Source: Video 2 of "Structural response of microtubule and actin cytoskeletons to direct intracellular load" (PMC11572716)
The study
The authors inject a droplet of magnetic ferrofluid into the nucleus of living cultured Chinese Hamster Ovary (CHO) cells, pull on it with magnetic tweezers (forces of several nN), and film how the cytoskeleton responds.

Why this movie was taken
It shows a creep experiment, in which a constant force is applied to the nucleus and later removed, in a cell without drug treatment. Microtubules are labelled with EGFP-tubulin (shown in grey) and imaged by spinning disk confocal microscopy. Left: the microtubule images alone. Right: the same images with green arrows for local microtubule displacement, computed by Particle Image Velocimetry. One frame per second; the printed clock runs from 00:00 to 00:19. White scale bar 10 µm; the green arrow above it is the displacement scale, 0.2 µm. The frames do not mark the tweezers, the ferrofluid or when the force is on; the images appear rotated, possibly to set the force direction horizontal, as stated for another movie.

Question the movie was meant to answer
How, if at all, do the microtubules in different parts of the cell respond while a force is applied to the nucleus?

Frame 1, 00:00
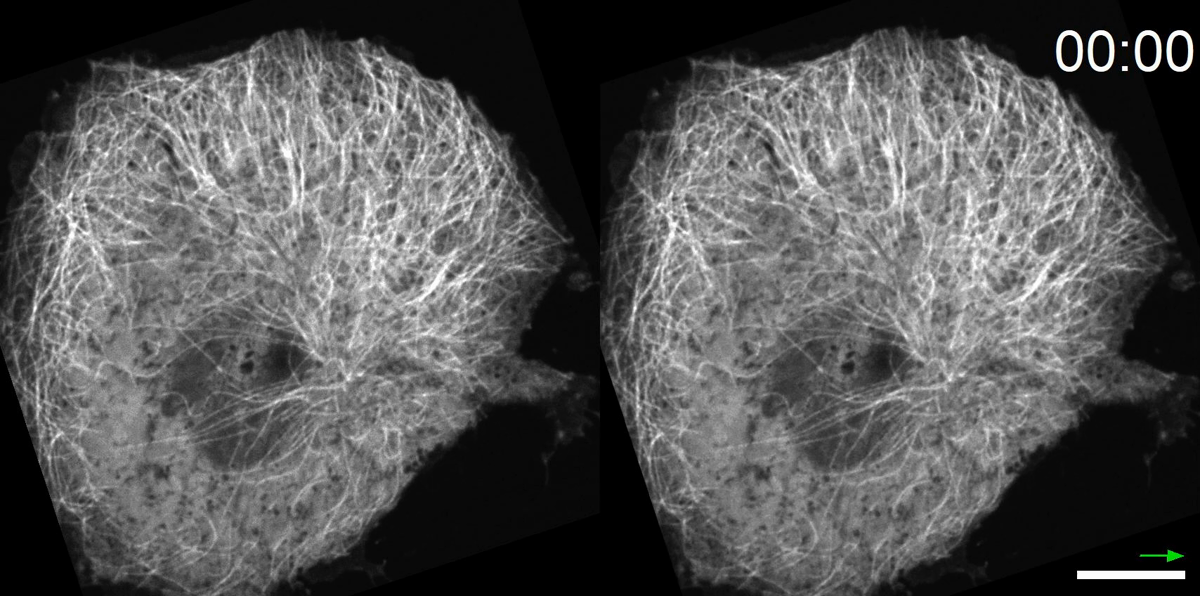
This CHO cell carries a microtubule network that both organises its interior and forms part of its mechanical scaffold. The filaments are stiff tubulin polymers that motors, crosslinkers and surrounding actin and intermediate filaments tie into the cytoplasm. In other cells, LINC complexes and motors also couple them to the nuclear envelope, so a pull on the nucleus could travel outward through these links, through the viscous and elastic cytoplasm, or both. The creep test asks how far such a load reaches, and whether the network flows or springs back when it is released.

EGFP-tubulin shows many microtubules converging just beside the nucleus, probably at the centrosome, and fanning into a dense, curved array toward the cell periphery. The nucleus excludes tubulin and appears as a dark, lobed region; filaments cross it, presumably running over or under it, and a bundle along one side makes close mechanical contact plausible. Diffuse signal between filaments is probably largely unpolymerised tubulin. The darkest patch, near the convergence point, might be the ferrofluid droplet, but nothing here identifies it.

No displacement arrows are drawn yet, so this frame gives a starting configuration. Many filaments are already bent, which shows that curvature alone cannot be read as a response to the magnet.

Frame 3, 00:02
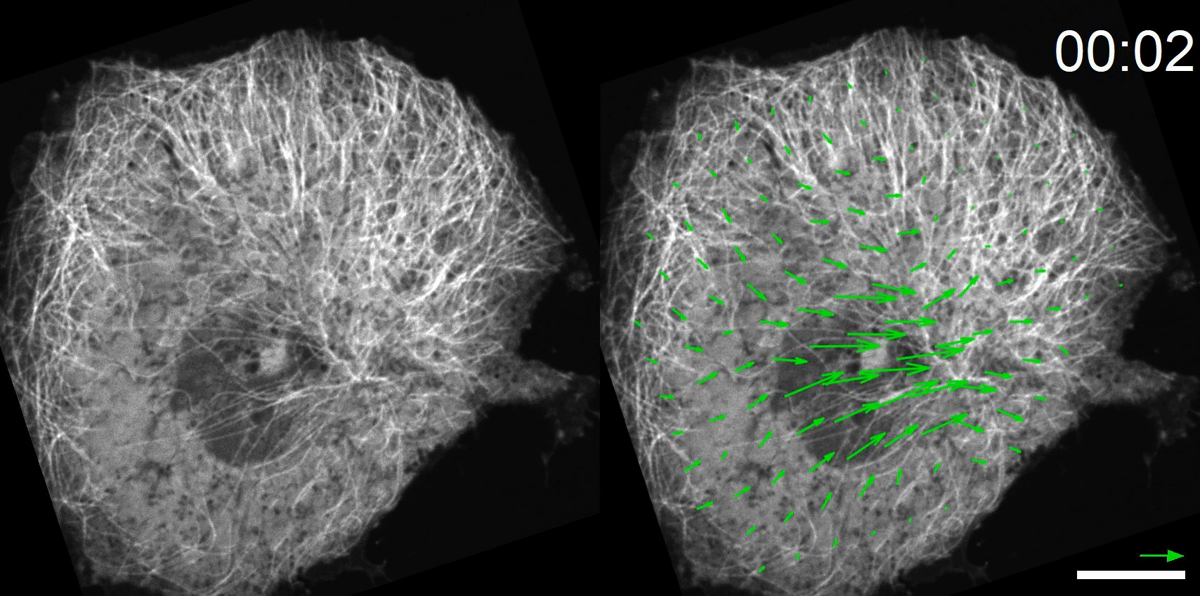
The magnet is probably now on: within a second the nucleus and the microtubules around it start moving toward the convergence point, and by 00:02 the arrows are longer. So coherent a motion, this fast, fits passive mechanical displacement better than microtubule growth or turnover. Features over the rear of the nucleus and at the convergence point have moved about 0.4 µm, and displacement falls away from there: about 0.1 µm in the network far behind and to one side, and next to nothing in the dense array on the flanks off the pull line. Behind the nucleus microtubules and cytoplasm are drawn inward; ahead they are pushed forward and spread apart. That is the pattern expected when a local pull acts on a connected, viscoelastic medium anchored near its edges, but it cannot separate direct nuclear links from drag through the cytoplasm.

The dark patch loses most of its area in these two seconds, and what remains lies farther forward. A tubulin-rich patch brightens from behind, largely where the dark patch had been. The dark body has probably been pulled forward or out of the focal plane, with cytoplasm filling the space it left, which makes it a better candidate for the droplet without proving it.

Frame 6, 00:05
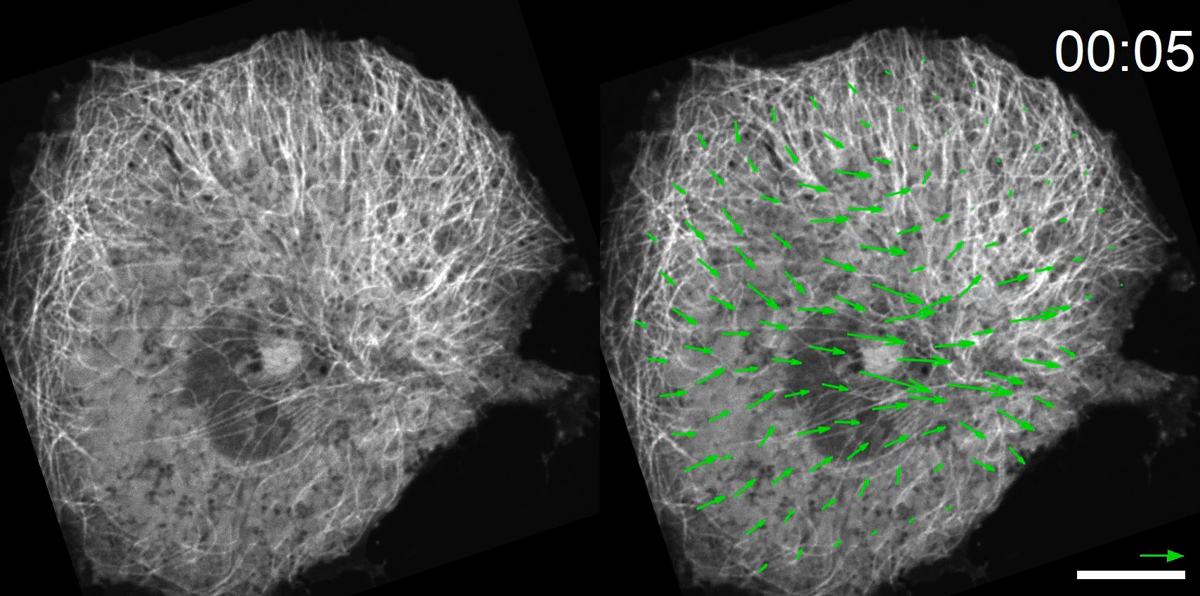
The load is now reaching further into the cell while the nucleus keeps advancing at a somewhat slower pace. Its rear edge has gone forward about 1.5 µm since the start, as expected when a viscoelastic medium under steady pull takes up more of the force; nothing retreats, so the magnet is probably still on. Microtubules behind and beside the nucleus have moved about twice as far as at 00:02, and those ahead on the pull line move outward too, by 0.1 to 0.2 µm. The front flank off that line hardly moves, so it probably is better anchored or receives less of the load.

Arrows over the nucleus shorten, yet features there have also moved about twice as far as at 00:02. Filaments crossing above or below the nucleus and changes in focal plane probably defeat the tracking, so these arrows understate the motion.

The tubulin-rich patch enlarges to almost 4 µm long and becomes brighter than the neighbouring cytoplasm, but stays sharply bounded, while the dark patch has nearly gone. That favours cytoplasm filling an indentation or fold over tubulin leaking through a ruptured envelope, which would be expected to spread through the nucleoplasm.

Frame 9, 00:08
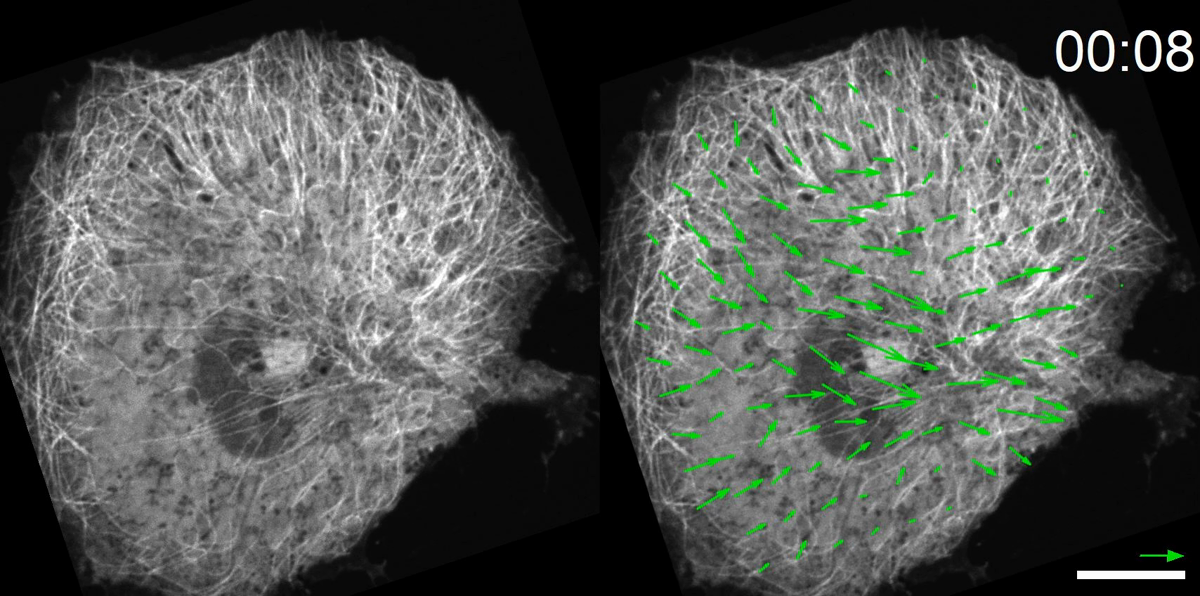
The cell has settled into slow creep: the nucleus and the microtubules near it edge forward along the same line, with no sign of recoil, so the load probably still acts. The rear nuclear edge gains about another half micrometre in three seconds, roughly 0.2 µm per second. Cytoplasm to the side of the nucleus gains less than 0.1 µm although its arrows stay long, so the arrows read best as displacement accumulated since the start. Those over the nucleus are long again, which supports poor tracking as the reason they shortened at 00:05.

The displacement pattern keeps its shape: about 1 µm at the rear of the nucleus, somewhat less at the microtubule convergence, about 0.2 to 0.3 µm in the network well ahead on the pull line and far behind, and almost nil on the front flank off that line. Strain is thus held between a mobile centre and a resistant periphery, though the microtubules themselves may not be what resists.

The tubulin-rich patch lengthens forward while its rear boundary stays put, so it is being drawn out along the pull more than carried with it. It remains sharply bounded beside a dark, well-defined rear lobe, consistent with continued nuclear tilting or deformation and an intact envelope.

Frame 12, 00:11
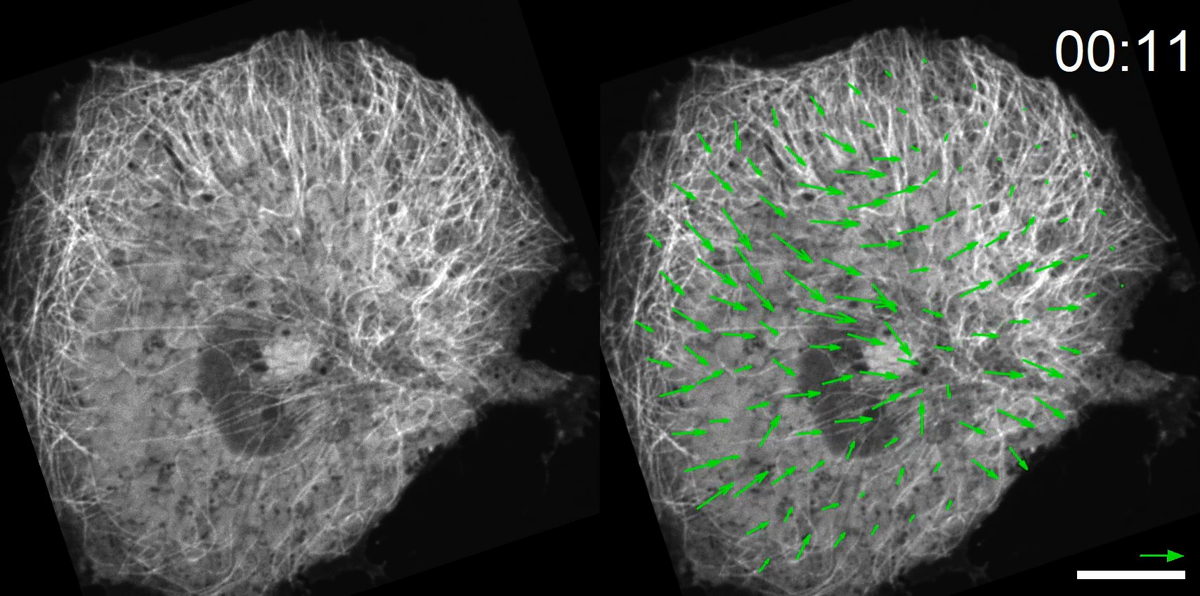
The cell is still creeping, and the nucleus continues forward with it. The rear nuclear edge gains another 0.5 to 0.9 µm in three seconds, about the same pace as before, and features over the nuclear lobe and the convergence point advance by nearly 0.2 µm. The network behind and to one side moves by well under 0.1 µm, so strain keeps building between the nucleus and its surroundings, as expected if load keeps passing into a viscoelastic medium. The front flank off the pull line still barely moves.

Arrows over the front of the nucleus and the convergence point shorten or turn sideways, but neither the nuclear outline nor the surrounding network retreats. This is not recoil. Microtubules here change their apparent arrangement, so local rearrangement or filaments leaving the focal plane probably defeats the tracking.

The nucleus also covers less of the focal plane than at 00:05, because its rear edge advances faster than the filaments across it and haze replaces the front of its lower lobe. It is probably being compressed along the pull or tilting out of the plane. The tubulin-rich patch turns mottled and extends forward without filling the nucleus, still favouring a cytoplasm-filled fold.

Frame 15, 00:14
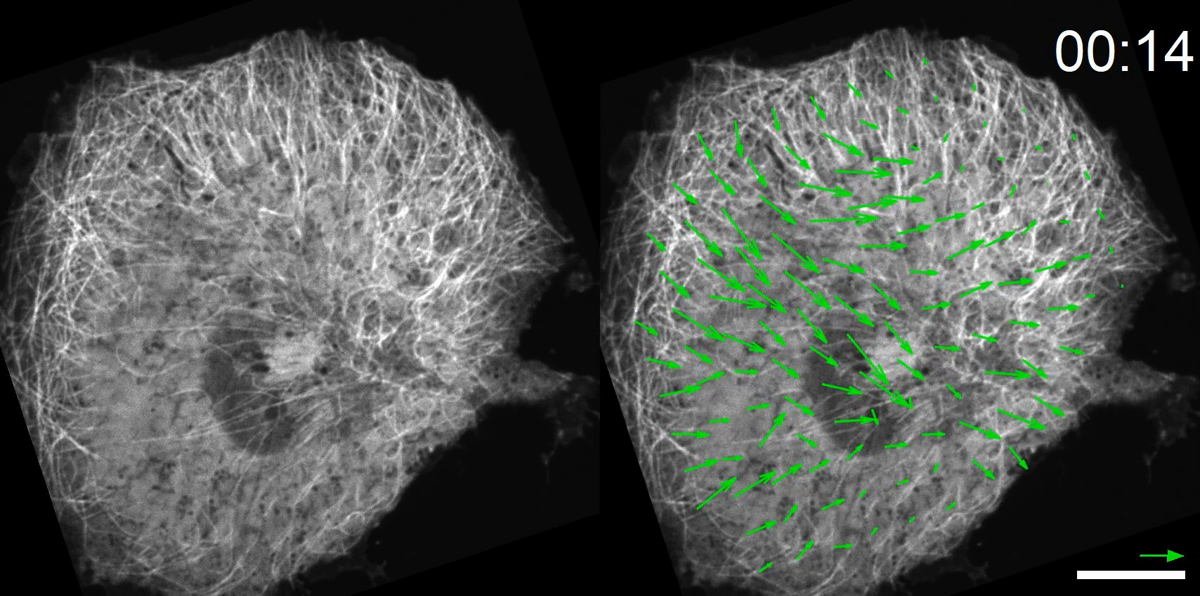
The cell is still creeping under what is probably a sustained load. The rear nuclear edge gains about another 0.3 µm in three seconds, its slowest advance so far, while features over the nuclear lobe and at the convergence point move by about 0.15 µm. The network to one side and behind yields by less than 0.1 µm, still toward the nucleus, and the front flank off the pull line hardly moves, so strain stays graded between centre and periphery. Neither the nuclear outline nor the surrounding network retreats, so elastic recovery has not visibly begun.

Arrows over the nucleus lengthen and swing obliquely, although the nuclear edge continues along its earlier line. Microtubules fanning across the lower nuclear lobe become more distinct, so tracking may be following filaments over or under the nucleus as it tilts, or mismatching them as focus changes. That argues against reading these vectors as nuclear motion.

The tubulin-rich patch becomes streakier and grows forward to about 19 µm², holding its brightness relative to the cytoplasm. Its streaks run roughly along the pull, consistent with a fold that is being drawn out and crossed by microtubules.

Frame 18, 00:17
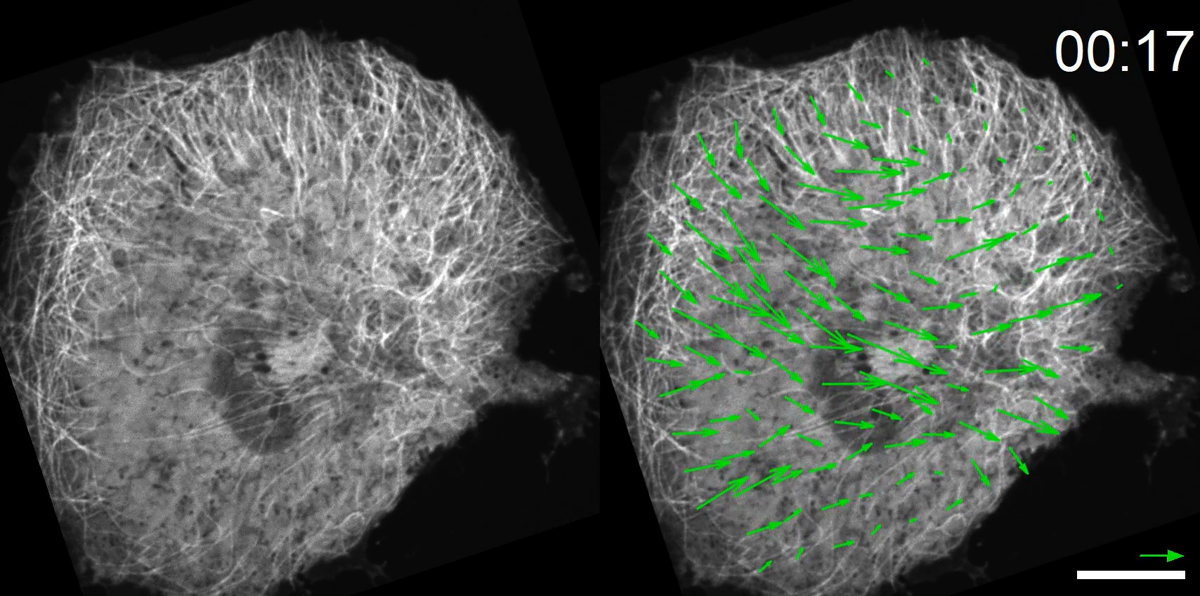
The cell remains loaded and has not reached a plateau: the nucleus and the network around it advance at least as fast as in the preceding seconds. The rear nuclear edge gains another 0.5 to 1 µm, features over its lobe about 0.3 µm, and the microtubules to one side and at the convergence point nearly 0.2 µm, all along the pull line. Because distant cytoplasm takes part as well, this is not only nuclear tilt or a focus change. The cell is still yielding, so the pull is almost certainly still on.

Over the nucleus, the oblique arrows swing back toward the pull line without a matching turn of the nuclear edge. This strengthens the view that their earlier sideways swing came mainly from tracking filaments that cross the nucleus or change focus.

Ahead of the nucleus, microtubules on the pull line have moved about 0.4 µm and those nearest the margin between 0.1 and 0.2 µm, whereas the front flank off that line has moved only about 0.05 µm. Resistance is therefore probably uneven around the periphery, perhaps through differences in adhesion, actin or distance from the load. The tubulin-rich patch lengthens a little more and stays confined.

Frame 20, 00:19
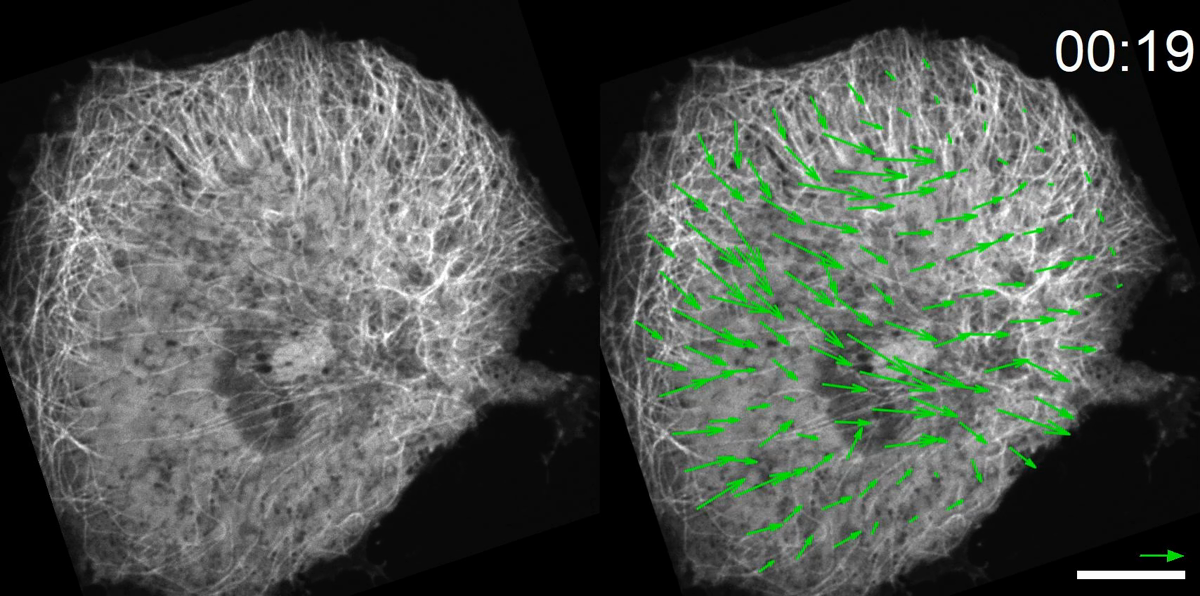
The cell ends the movie still yielding. In these two seconds the rear nuclear edge and the features over its lobe gain roughly another 0.3 to 0.5 µm, and the network behind, beside and ahead of the nucleus gains nearly 0.1 µm, with no recoil, so the pull is still on. Recovery is not visible, and these frames cannot say how much of the deformation is elastic.

The microtubule network carries the disturbance well beyond the nucleus, but it declines steeply. Features over the nuclear lobe have moved about 2 µm since the start, the convergence point about 1.5 µm, the cytoplasm 8 to 10 µm behind the nucleus and the network ahead on the pull line about 0.5 µm, and the front flank off that line less than 0.1 µm. Arrows far behind look as long as those over the nucleus because the latter fail to follow the larger motion there. Such reach fits a mechanically connected cytoplasm, but without perturbing microtubules or actin it cannot show which one transmits the load.

The nucleus now occupies less than half the area it had in this plane at 00:03, as its rear dims and haze replaces its front, so it is probably tilting or being squeezed out of focus. The tubulin-rich patch keeps its size and stays confined.

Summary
The nucleus of this CHO cell sits in a crowded, viscoelastic cytoplasm, beside a microtubule aster that reaches a dense peripheral array. When the magnet pulls on the nucleus, anything tied to it or dragged with it should move, while anchored regions hold. From the first second the nucleus and surrounding microtubules shift along one line, faster than growth or turnover would readily explain.

The cell then creeps without reaching a plateau. The rear nuclear edge advances about 1.5 µm by 00:05, 2.8 µm by 00:11 and a little over 4 µm by 00:19, while features over the nuclear lobe move about 0.8, 1.2 and 2 µm. The edge outruns the features and the nucleus shrinks in the focal plane, so it is probably compressed along the pull, tilted, or both. The arrows understate motion over the nucleus and are safer for direction than for size.

This movie ends before release. The authors' longer recording of the same cell (Video 1) contains these 20 seconds. In the 10 s before them the network drifts by no more than about 0.05 µm. About two seconds after them the whole network snaps back within one second, presumably when the force is removed, and then relaxes slowly.

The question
Microtubules respond over much of the cell, but unevenly. Behind the nucleus and to one side they move inward toward it; ahead they move outward, spreading toward the margin. By 00:19 the convergence point has moved about 1.5 µm, the network 8 to 10 µm behind the nucleus and that ahead on the pull line about 0.5 µm, and the front flank off the pull axis less than 0.1 µm. The response looks like a connected cytoplasm deforming, more than local displacement at the nucleus.

In the longer recording, about 36 s after release, the nuclear lobe and convergence point have recovered roughly 40% of their displacement and the network ahead and to the side about 70%. The deformation is therefore partly elastic, with a slow or lasting part near the nucleus. The movie does not show what carries the force. In a latrunculin-treated cell (Video 4) microtubules near the nucleus move several micrometres within 9 s, which would fit actin resisting the load, but cell shape and applied force may differ.

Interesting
The tubulin-rich patch appears as the dark patch beside the convergence point shrinks, largely on its site, and is drawn out along the pull to about 20 µm². In the longer recording it fades slowly after release and a dark patch returns about 3 to 4 µm ahead of its first position. The dark body is probably the droplet, or the part of the nucleus holding it, carried forward and out of the focal plane while cytoplasm fills the space. A leak confined by chromatin is less likely. Confidence is moderate. Z-stacks with a lamin marker, a nuclear-localised fluorescent protein and labelled ferrofluid would separate them.

The microtubule convergence and many filaments around it lose definition between 00:00 and 00:19, while haze remains. A focused array reappears ahead of the returning dark patch after release, which favours distortion and loss of focus over breakage or depolymerisation. Confidence is moderate. Volumetric imaging with a centrosome marker, and repeats with taxol, would help.

The front flank off the pull axis barely moves, although microtubules nearer the axis are displaced close to the margin. Adhesions or cortical actin may anchor it, or it may simply receive little load. Confidence is good for the difference, low for its cause. Paxillin and actin imaging, pulls in other directions and actin depolymerisation in the same cell would test this.

